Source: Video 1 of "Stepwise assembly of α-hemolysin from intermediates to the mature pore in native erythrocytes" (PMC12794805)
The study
The authors add purified alpha-hemolysin, a small pore-forming toxin, to human HL-60 cells (a cultured leukaemia line used as a stand-in for neutrophils) and to rabbit red blood cells. They use light microscopy to follow the cells and cryo-electron microscopy to examine the toxin.

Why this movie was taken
It is the control for the HL-60 imaging, captioned only as a control HL-60 cell, so presumably without toxin; the companion movie shows toxin-treated cells (100 nM in the imaging methods). One cell is shown in a single panel. Red is most likely Nile red, a lipophilic dye used to label membranes (excitation 540 nm, emission 565–610 nm); the DNA dye DAPI was also used in these experiments, but no blue channel is visible in the frames supplied. HL-60 imaging used a Zeiss Elyra 7 with a 40× oil objective. Scale bar 5 µm. No clock is printed and the frame interval is not given; the file has 25 frames, about 9 of them distinct.

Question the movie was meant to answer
What do the outline and the membrane-dye staining of a control HL-60 cell look like over the recording, as a baseline for comparison with toxin-treated cells?

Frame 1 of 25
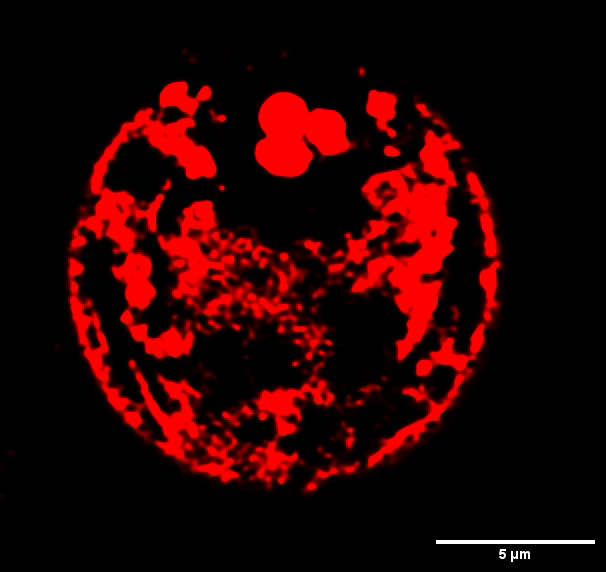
An HL-60 cell is a promyelocyte-like leukaemia cell: a plasma membrane encloses a large nucleus and a cytoplasm filled with ER, mitochondria, granules and lipid droplets. In an intact cell, the membrane holds ion gradients that pumps maintain, and the cortical actin beneath it supports its shape. Alpha-hemolysin is known to assemble into heptameric pores that break this barrier, leaking ions and ATP. This cell, presumably without toxin, shows what membranes look like when that challenge is absent.

At the start the cell is rounded, about 13 µm across, within the normal HL-60 range, and shows no obvious large bleb. Nile red, the likely dye, traces a thin, beaded plasma membrane around most of the circumference. The outline is interrupted at one pole, but high-contrast display or the optical section could break the line, so this is not evidence of rupture. Inside, dense membrane clusters flank a finer mesh, probably ER and other organelles. Three smooth, touching bodies, each roughly 1.5 µm wide, are probably lipid droplets, because Nile red partitions strongly into neutral lipid; large vesicles are an alternative. Dye-poor areas could be nucleus or vacuoles, which cannot be separated without a DNA signal. One frame cannot establish viability.

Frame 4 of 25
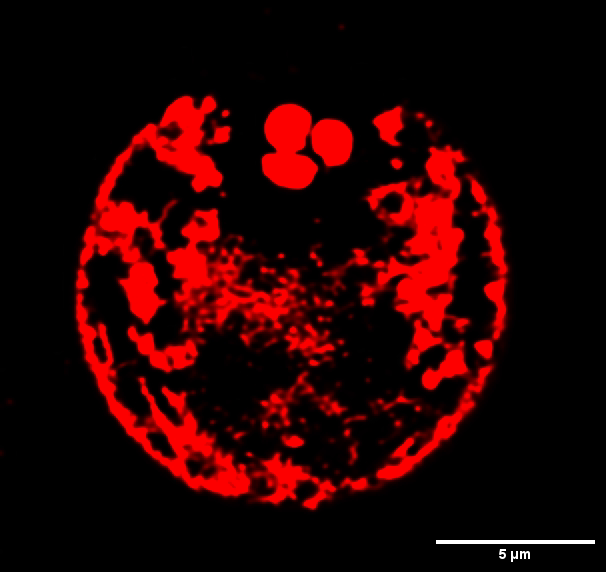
The cell keeps its cross-section and overall architecture while its internal membranes rearrange locally. Its diameter stays near 13.5 µm and no bleb appears, so there is no visible swelling in this plane, as expected if the plasma membrane still regulates ion and water balance, though dye staining does not measure permeability. The whole cell shifts by about 0.4 µm without turning, probably through drift.

Deeper in the cytoplasm, a dense membrane patch near the pole opposite the three round bodies gives way to finer strands and puncta, and the lower edge of one large lateral cluster becomes more branched. ER remodelling and motor-driven organelle movement could produce this, but so could a slight change in focal plane. The large clusters and main dye-poor spaces keep their arrangement. One of the three bodies now shows a narrow gap from its neighbours, while the other two still share a saturated contact, so their boundary cannot be judged. Their centres stay about 1.3 to 1.6 µm apart, giving no sign of merging; droplets coated by a phospholipid monolayer and proteins would be expected to resist fusion. The interrupted pole persists without an obvious bulge or collapse.

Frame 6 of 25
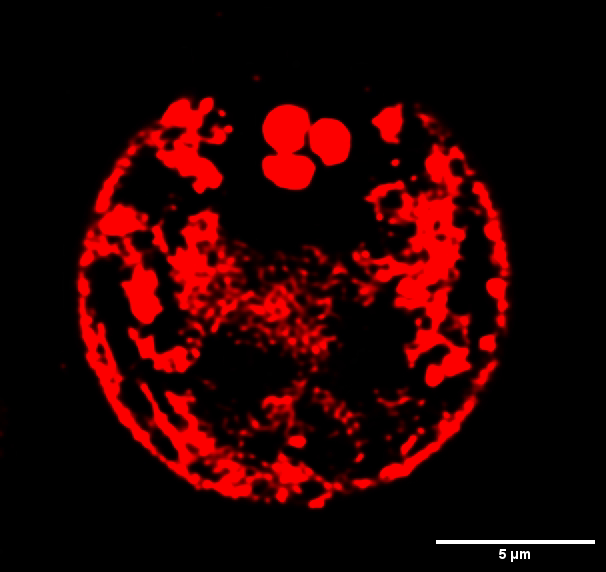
The cell's internal membranes behave on two scales: the fine central mesh is redrawn while the coarser membrane masses stay in place. Individual strands and puncta in the mesh can't be matched to the previous frame, yet the mesh occupies the same territory and borders the same dye-poor spaces. ER tubules and small vesicles in living cells are known to move and reconnect within seconds, so this probably includes real motion, although reconstruction noise in dim regions could produce similar flicker.

The lateral masses loosen slightly at their edges, and two patches just inside the plasma membrane look rounder and more separate, perhaps from small movements through the section. The three probable lipid droplets keep their size and spacing, with no sign of fusion. The plasma membrane remains near-circular and about 13.5 µm across in this plane, without blebs.

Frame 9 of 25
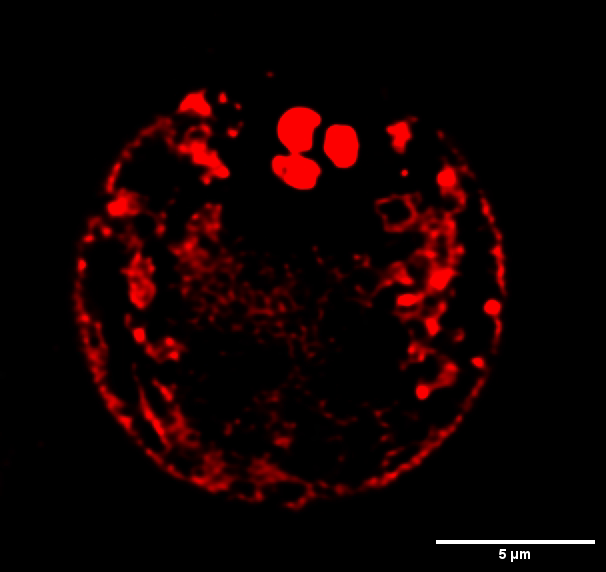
The HL-60 cell turns slightly as a unit while its plasma membrane keeps its near-circular, roughly 13.4 µm outline. Membrane bodies near the interrupted pole, along both flanks and at the opposite pole shift in one clockwise sense, by about five degrees. That fits a loosely attached, suspension-type cell rotating passively, better than separate organelle transport.

Nile red signal falls in one step, across the plasma membrane, lateral masses and central mesh together, to roughly a fifth to a third of its former level where the display was not saturated. The fine structure stays, so neither lipid loss nor membrane damage explains it. Photobleaching should build up gradually, and the earlier images hardly dimmed, so changed illumination, dye signal or display scaling is more likely. With less saturation, one lateral mass resolves into strands and puncta, and the ring beside it, already traceable, stands out at about 1.3 µm wide, probably a vacuole or looped ER.

The three probable lipid droplets stay bright, with one now clearly apart. One of the other two is notched and its partner carries a dye-poor pinprick; the pair still touch. A free liquid droplet would not normally be notched, though movement during acquisition or pressure from a neighbour could produce this, so their identity is less certain. No bleb or swelling appears.

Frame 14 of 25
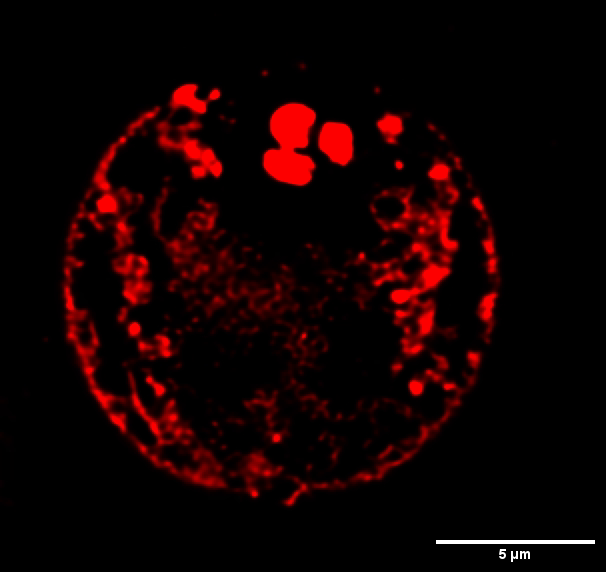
The HL-60 cell keeps its plasma membrane near-circular and about 13.5 µm across while the membranes seen along its flanks change. It turns about one degree clockwise by frame 11 and back again by frame 14, with a net shift of about 0.25 µm, so the earlier rotation has not continued as steady movement.

Between frames 11 and 14, several changes arrive together in different parts of the cell. Along one flank, a compact membrane cluster opens into loops, and a thin, curved strand about 2 µm long borders the dye-poor space beside it, where a similar strand lay at frames 1 and 4. At the pole opposite the lipid-rich bodies, the small loop seen at frame 11 is reduced to a short spur, again much as at frame 1. Such a coordinated return is best explained by the optical section moving back towards its earlier level; the strand is then probably a lasting ER tubule, or a sheet seen edge-on, rather than one newly extended.

The notches on the three lipid-rich bodies change, and two share a broader contact. They remain distinguishable, and display saturation could merge neighbouring edges, so this is not clear fusion. Nile red dips slightly at frame 11 and is a little brighter again by frame 14, which does not fit steady photobleaching. Without blebs or visible swelling, the cell still provides a stable morphological baseline.

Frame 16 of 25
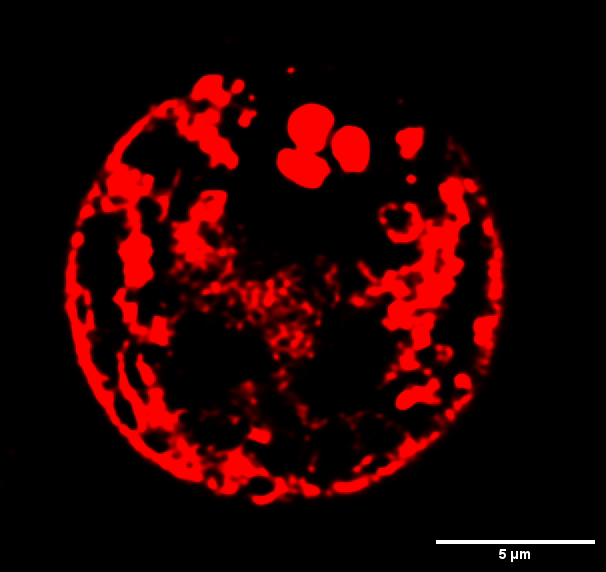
The HL-60 cell turns again as a unit. The lipid-rich bodies, the membrane cluster by the interrupted pole and both flanks move clockwise together by roughly six degrees, the same sense as before, while the cross-section stays near 13 to 14 µm with no large bleb. Rotation in steps still fits passive turning of a loosely attached cell.

Nile red roughly doubles across the plasma membrane, flanks and central mesh together, which argues against photobleaching as the cause of the earlier dimming. Illumination, display scaling, focus or dye uptake could explain the rise; saturation makes membranes look thicker and clusters merged.

The ring on one flank travels with the cell, supporting a real compartment, probably a vacuole. The lipid-rich bodies look smoother, with two still pinched at their contact, so droplets remain plausible and fusion unproven. At the opposite pole, the short membrane spur is again part of a loop about 1 µm wide, in the place where a loop was seen up to frame 11. This is probably one lasting surface fold or cortical vesicle crossing the section at different levels, not a new structure.

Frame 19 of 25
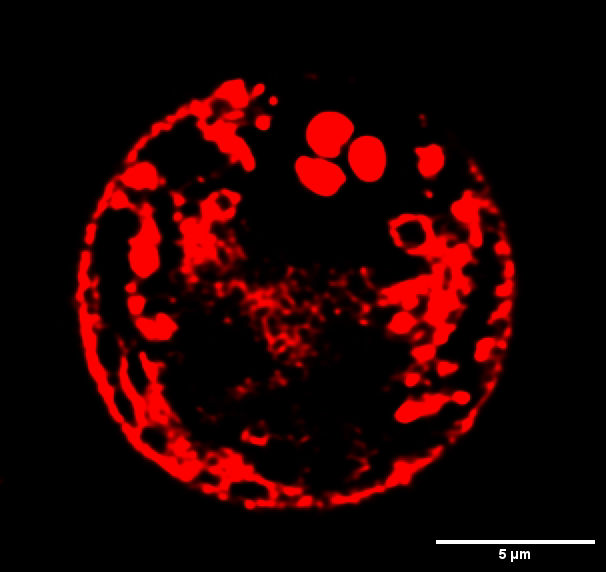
The HL-60 cell turns clockwise again by about four degrees and shifts sideways by roughly 0.3 µm, while its cross-section stays near 13.8 µm with no bleb. Organelles on opposite sides move in opposite directions about the cell centre, so passive rolling remains more likely than directed organelle transport.

Narrow gaps now separate all three lipid-rich bodies, although Nile red at the contact between the pair that seemed joined falls only partly. That pair also looked joined when the whole cell was dim, so saturation alone does not explain the earlier bridge; close contact blurred below the resolution, or a small change of section, is more likely than fusion followed by division. Their flattened and indented sides fit compression between neighbours or deformation during acquisition, but do not prove they are droplets.

The flank ring now has a continuous rim and keeps its 1.4 µm width, strengthening the case for a vacuole beside the ER-rich mass. That mass shows clearer gaps. At its lower edge, a round body that had stood apart just beneath the plasma membrane now meets the end of a rod-like body, through contact or overlap in the section. Nile red labelling of the plasma membrane looks thinner and more beaded in places, probably reflecting less saturation rather than membrane loss.

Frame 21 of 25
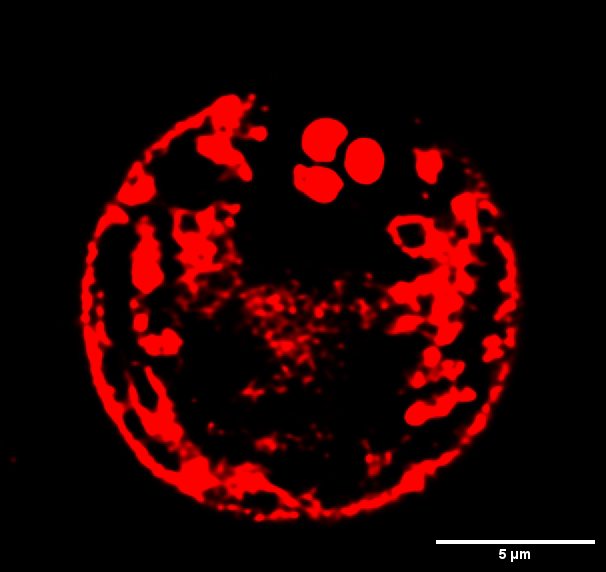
The HL-60 cell now turns back about three degrees anticlockwise, against its earlier clockwise steps. Membrane bodies shift in opposite senses around the centre, on top of a common drift of roughly 0.3 µm. The motion is therefore better described as rocking, as expected of a loosely attached cell nudged by its medium, though cortical activity isn't excluded.

Inside one flank mass, the rim of a small ring opens while an adjoining dye-poor gap becomes enclosed by a continuous strand. ER tubules elsewhere make and break such loops, but a small focal shift could redraw them too. The larger ring on the opposite flank persists at about 1.4 µm, and the three lipid-rich bodies are separated more clearly. Pinprick dye-poor spots appear in several unlike bodies, which suggests reconstruction effects. The one in a lipid-rich body, however, lies where that body showed a spot at frames 9 and 11, so a real dent or inclusion is possible there.

The plasma membrane stays near-circular, about 13.7 µm across, without blebs or swelling, so the baseline holds.

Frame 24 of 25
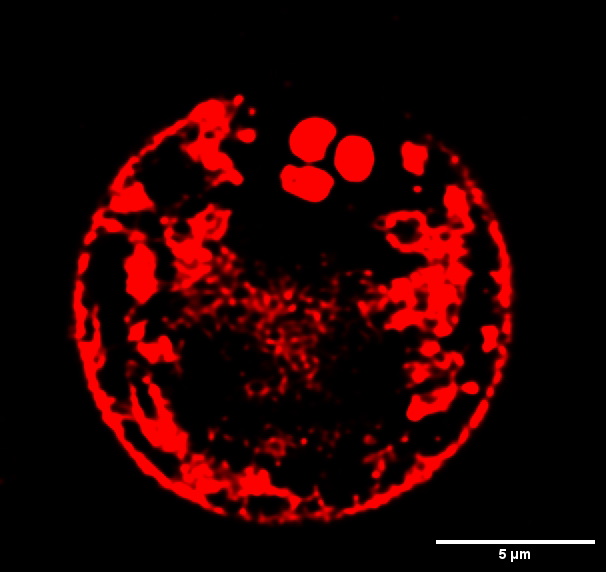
The HL-60 cell keeps turning back, rotating roughly another three degrees anticlockwise with about 0.2 µm of sideways drift. One flank descends while the other rises and the lipid-rich bodies swing along the interrupted pole. Two steps in the same reversed sense support slow passive rocking, although cortical forces remain possible.

The flank ring travels with the cell. Beside the opposite flank, the inner membrane mass is redrawn into a hooked strand around small dye-poor gaps, by ER remodelling or a slight focal shift. Across the cell, the round body about 0.5 µm wide at the end of the rod-like membrane body stands apart again. It was already separate, in the same place in the cell, up to frame 16, so this is a touching or overlapping pair parting, not good evidence of vesicle fission.

The pinprick in one lipid-rich body persists and moves with it, which favours a real dent or inclusion over random noise. The plasma membrane remains near-circular, about 13.8 µm across, without blebs. The section is about 2% wider than at frame 1, and the spacing of internal organelles has widened by one to two percent as well. A slow move of the section towards the cell's widest level would do this; slight flattening or swelling cannot be excluded from one plane.

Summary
The HL-60 cell maintains a plasma membrane around mobile organelles. Pumps and cortical actin are known to sustain volume and shape in such cells, but Nile red, the likely dye, shows only their morphological result. No clock is available, so times are frame numbers; the 25 frames hold ten distinct images.

From frame 1 to 24 the cell stays near-circular without large blebs. Its cross-section widens gradually from about 13.5 to 13.8 µm, some 2%, and the spacing of internal organelles widens by one to two percent with it, so display saturation is not the whole cause. A slow change of section, flattening or slight swelling could be. Flank masses and three lipid-rich bodies keep their arrangement, while the central mesh, perhaps including ER, is mostly redrawn between images. Two of the bodies appear joined up to frame 16 and separate from frame 19, so lasting fusion is not supported. The flank ring, probably a vacuole, can be traced from frame 1. The cell turns clockwise in uneven steps to about 15 degrees by frame 19, then back about six by frame 24, probably rocking passively. At frame 14 several distant structures resemble frame 1 again, which suggests the section moves up and down through the cell. Nile red drops in one step at frame 9 and recovers by 16, against bleaching.

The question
The control HL-60 cell keeps a round outline, beaded plasma-membrane labelling, dense flank clusters and three strongly stained internal bodies; frames 1, 6, 14, 19 and 24 show this. The movie answers the question clearly for gross shape, with no large blebbing, collapse or lasting loss of membrane staining. The companion toxin-treated cell, by contrast, bulges at one pole, where its outer membrane breaks up amid accumulating particles. The control answers only partly for fine membrane structure, because one pole is poorly traced, saturation varies and one shifting section is seen. Changes in intensity, bead thickness, mesh texture or small loops alone would therefore be weak evidence of toxin action. The companion file holds about twice as many distinct images, so rates should not be compared by frame number. The recording does not measure permeability or viability, and one cell of unknown duration gives no population range.

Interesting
1. The weakly stained pole, roughly 30 to 45° of the circumference, turns with the cell (frames 1, 14, 19). This argues against a fixed illumination defect. The toxin-treated cell also has gaps in its outline beside its brightest bodies, so signal suppressed by processing near bright objects deserves testing; membrane of different composition or leaving the section are alternatives. Confidence that it travels is fairly high; its cause is unknown. Z-stacks, raw images and a second membrane marker would test it.

2. Dye-poor crescents lie between the plasma membrane and both flank masses in all five frames above. They could be an organelle-excluding actin cortex, vacuoles or peripheral nuclear lobes. Persistence is clear; identity is a guess. DAPI, an actin label and an ER marker would distinguish these.

3. The three lipid-rich bodies, about 1.3 to 1.5 µm each, crowd together without lasting fusion, despite changing contours. They may be lipid droplets whose surface coats resist coalescence; confidence is moderate, because large droplets should round up, and differentiated HL-60 cells had almost no droplets unless stimulated [PMC3731282]. BODIPY 493/503 with a perilipin label, and lysosomal or granule markers, would test this.

